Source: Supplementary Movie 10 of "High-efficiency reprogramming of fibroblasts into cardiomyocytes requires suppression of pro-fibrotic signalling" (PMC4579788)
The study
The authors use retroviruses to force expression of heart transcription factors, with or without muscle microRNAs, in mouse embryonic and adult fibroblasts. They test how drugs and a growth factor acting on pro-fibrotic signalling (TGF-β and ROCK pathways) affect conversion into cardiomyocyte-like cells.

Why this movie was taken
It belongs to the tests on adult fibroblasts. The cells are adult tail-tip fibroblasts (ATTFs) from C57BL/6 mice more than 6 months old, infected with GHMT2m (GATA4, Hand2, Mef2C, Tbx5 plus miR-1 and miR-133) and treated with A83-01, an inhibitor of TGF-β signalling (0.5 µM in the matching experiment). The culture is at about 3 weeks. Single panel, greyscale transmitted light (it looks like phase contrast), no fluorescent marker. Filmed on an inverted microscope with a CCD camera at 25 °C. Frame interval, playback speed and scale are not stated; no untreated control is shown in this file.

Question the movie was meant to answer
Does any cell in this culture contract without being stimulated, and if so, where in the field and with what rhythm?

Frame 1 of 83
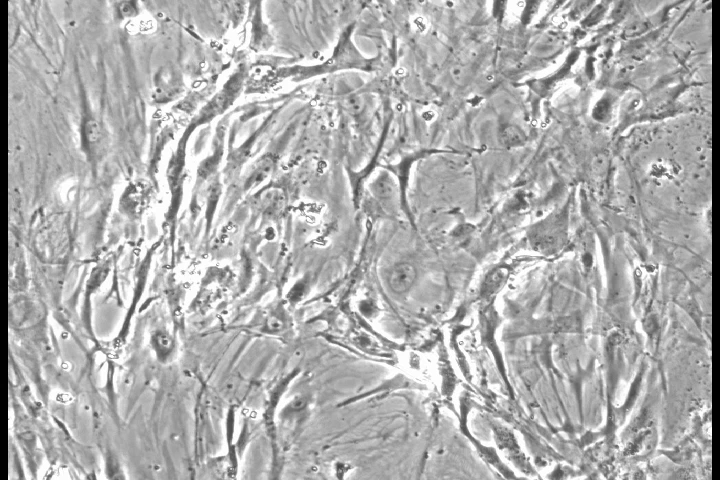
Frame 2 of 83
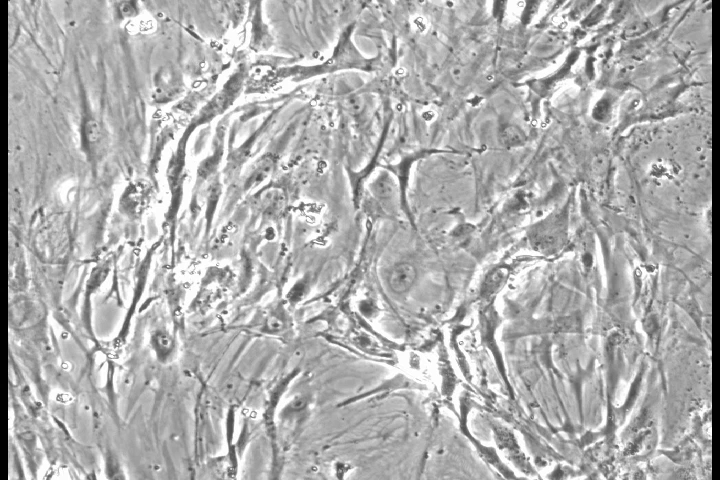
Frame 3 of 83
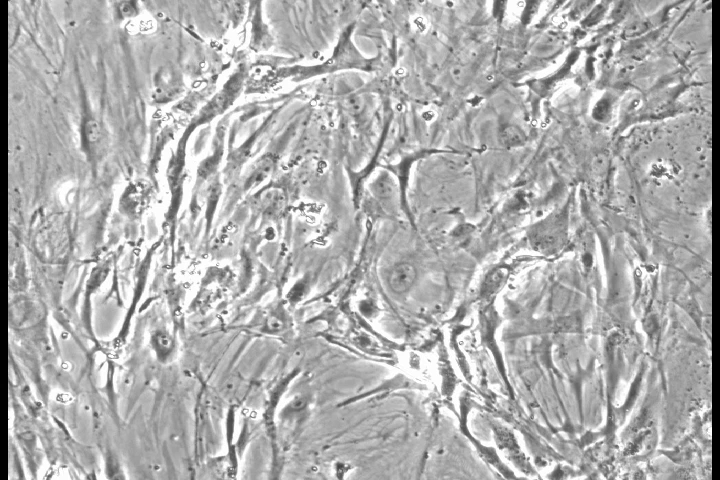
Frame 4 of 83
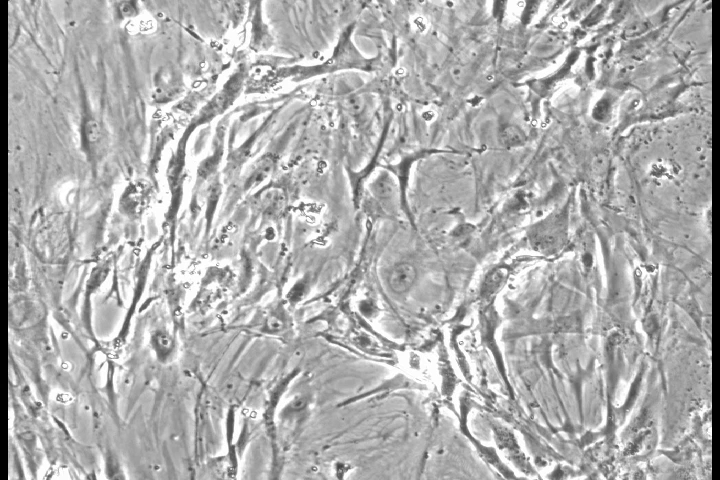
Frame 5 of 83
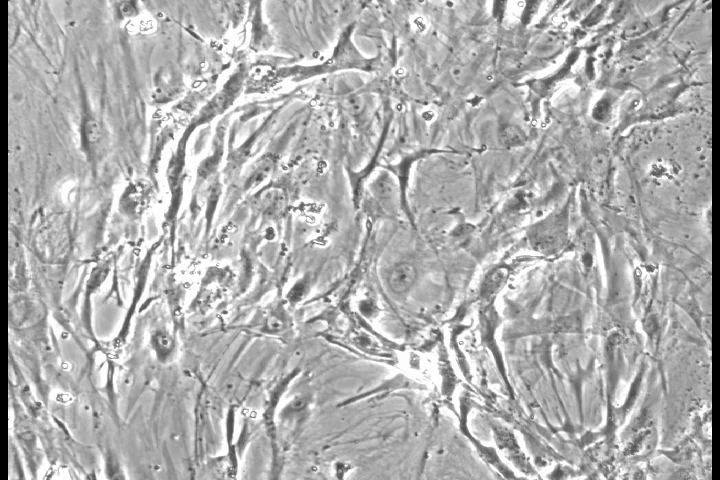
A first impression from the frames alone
One cell end is pulled in opposite directions in different contractions. The upper end moves toward its own body in some events (about frames 1 and 62–63) and toward the granular neighbour in others (about 44 and 76–77). A cell with one contractile axis should pull its end the same way each time. The outward pulls suggest that the granular neighbour, or a second overlapping cell, also contracts and drags this end passively (inference). If so, the apparent irregular rhythm of one cell may be two simpler rhythms added together.

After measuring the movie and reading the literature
Two contraction sites tug one cell end
In one culture of skin fibroblasts turned into heart-like cells, the end of one twitching cell is pulled outward in three contractions and inward in others, apparently because two separate places contract at different times and the shortening spreads along the cell; whether those places are two cells or one is unknown.

What could not be tested comes first: the file has no membrane label and no calcium signal, so neither cell identity nor cause can be settled, and a null of shifted paths did not separate this cell by strain size alone (10.5 % of paths matched it).

The observation itself holds. Along its axis the strap end moves outward in three episodes (0.28 px at frame 15, 1.37 at 44, 0.81 at 77) and inward in four that have a baseline (0.25 px at 20, 0.44 at 41, 0.26 at 47, 0.36 at 64). Quiet scatter at the tip is 0.06 px and static tissue 0.02 px. A second tracker gives the same signs (34), synthetic shifts are recovered (6), and the main events are not at compression key frames (1). The inward pulls are small.

The reader inferred a second contracting unit. The pixels support that. All three outward pulls coincide with shortening at the upper right; the two strong ones converge from both sides on part of the granular neighbour (12, 34). Three of four inward pulls coincide with shortening in the body (25). The fourth, at 47, follows the large outward pull as the shortening moves on; this happened in one of three upper episodes, and rebound could also explain it.

Passive dragging alone is not supported: the strap itself shortens at 44-46, and in the best case a band of shortening travels about 140 px down the cell between frames 42 and 53 (12.9 px per frame, 38). Eight bands were fitted, three outward and five inward, but only three are well sampled. Two of the outward ones jump, so fixed sites firing in turn are possible.

Is it a second cell? Five of six bands that reach about (510,260) do not cross, which suggests a border; one does cross, and one may have met activity from the other side. I call it even. The idea of two simple rhythms rests on two intervals (29 and 32 frames) and is not established.

Opposite pulling was not shown in any other movie. A travelling band in one direction was seen in one elongated cell of Movie 9, five of five beats (35, 38). A bipolarity measure scored the other movies higher than this one (30); I think it is confounded, but it does not favour this movie.

The paper's Fig. 7 and the text read use the movie only for counts (13, 14). Out-of-step local calcium waves in heart muscle are known (PMC6062622, 28). What remains is a description of one reprogrammed cell. Deciding test: fast calcium imaging with a membrane label, then cutting the contact.

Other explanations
The first two divide the 70 %. (1) Neighbour or overlapping second cell contracts, with or without coupling (35 %): for, two-sided convergence on the neighbour and fading of most bands at one place; against, neighbour patch averages move <=0.17 px (weak test, since a sink cancels) and the strap itself shortens at 44-46, so purely passive drag is not the full account. (2) One long or branching cell with two initiation sites (35 %): for, the 42-53 band runs about 140 px across the supposed border; against, 5 of 6 bands reaching that place do not cross it. (3) One site, with rebound or bending in a deforming network giving the other direction (15 %): may explain 47; does not explain inward pulls at 20 and 64 with no outward pull just before (frame 15-16 precedes 20 by about 4 frames, so 20 is not fully excluded). (4) Motion imported from another contracting region: lower and left bands also move at 14, 36-45 and 64; 10-12 %. (5) Compression, drift or focus artefact: <3 % for 44 and 76, higher for the 0.2-0.3 px inward pulls.

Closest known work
Nearest opened: PMC6062622 (passages), spontaneous calcium waves in rat trabeculae that are not simultaneous across neighbouring myocytes and later synchronise. Same: local, out-of-step activity in neighbouring muscle. Differs: native tissue with isoproterenol and caffeine, calcium rather than motion. PMC7511828 (passages): in hiPSC-CM sheets motion direction varies with the paced site, and a region may be passively stretched; same principle, sheet scale. PMC6107030 (passages): simulated atrial myocytes, waves start at several foci. PMC5789715 (passages): no direction data. PMC6209824 (search opening only): asynchronous calcium release and non-homogeneous myofilament activation. Reprogramming papers PMC6800441, PMC6482135, PMC5578192 (search openings only): nothing on direction in what I saw. Left as new: the two-direction pull and travelling shortening in a reprogrammed adult fibroblast, as a description of one cell; travelling band in one cell of a second movie.

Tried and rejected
Shifted-path strain null: failed to separate the cell (10.5 % exceed). Granular-interior mean displacement: uninformative across a sink. Motion PCA and bipolarity maps: the other movies scored as more bipolar than this one (0.66, 0.67, 0.85 against 0.51), so that measure gives no sign that this movie is special; I judge it confounded by the baseline. Calcium movie for wave direction: too coarse. A check returned nothing and 29 failed; redone in 21, 25 and 34.

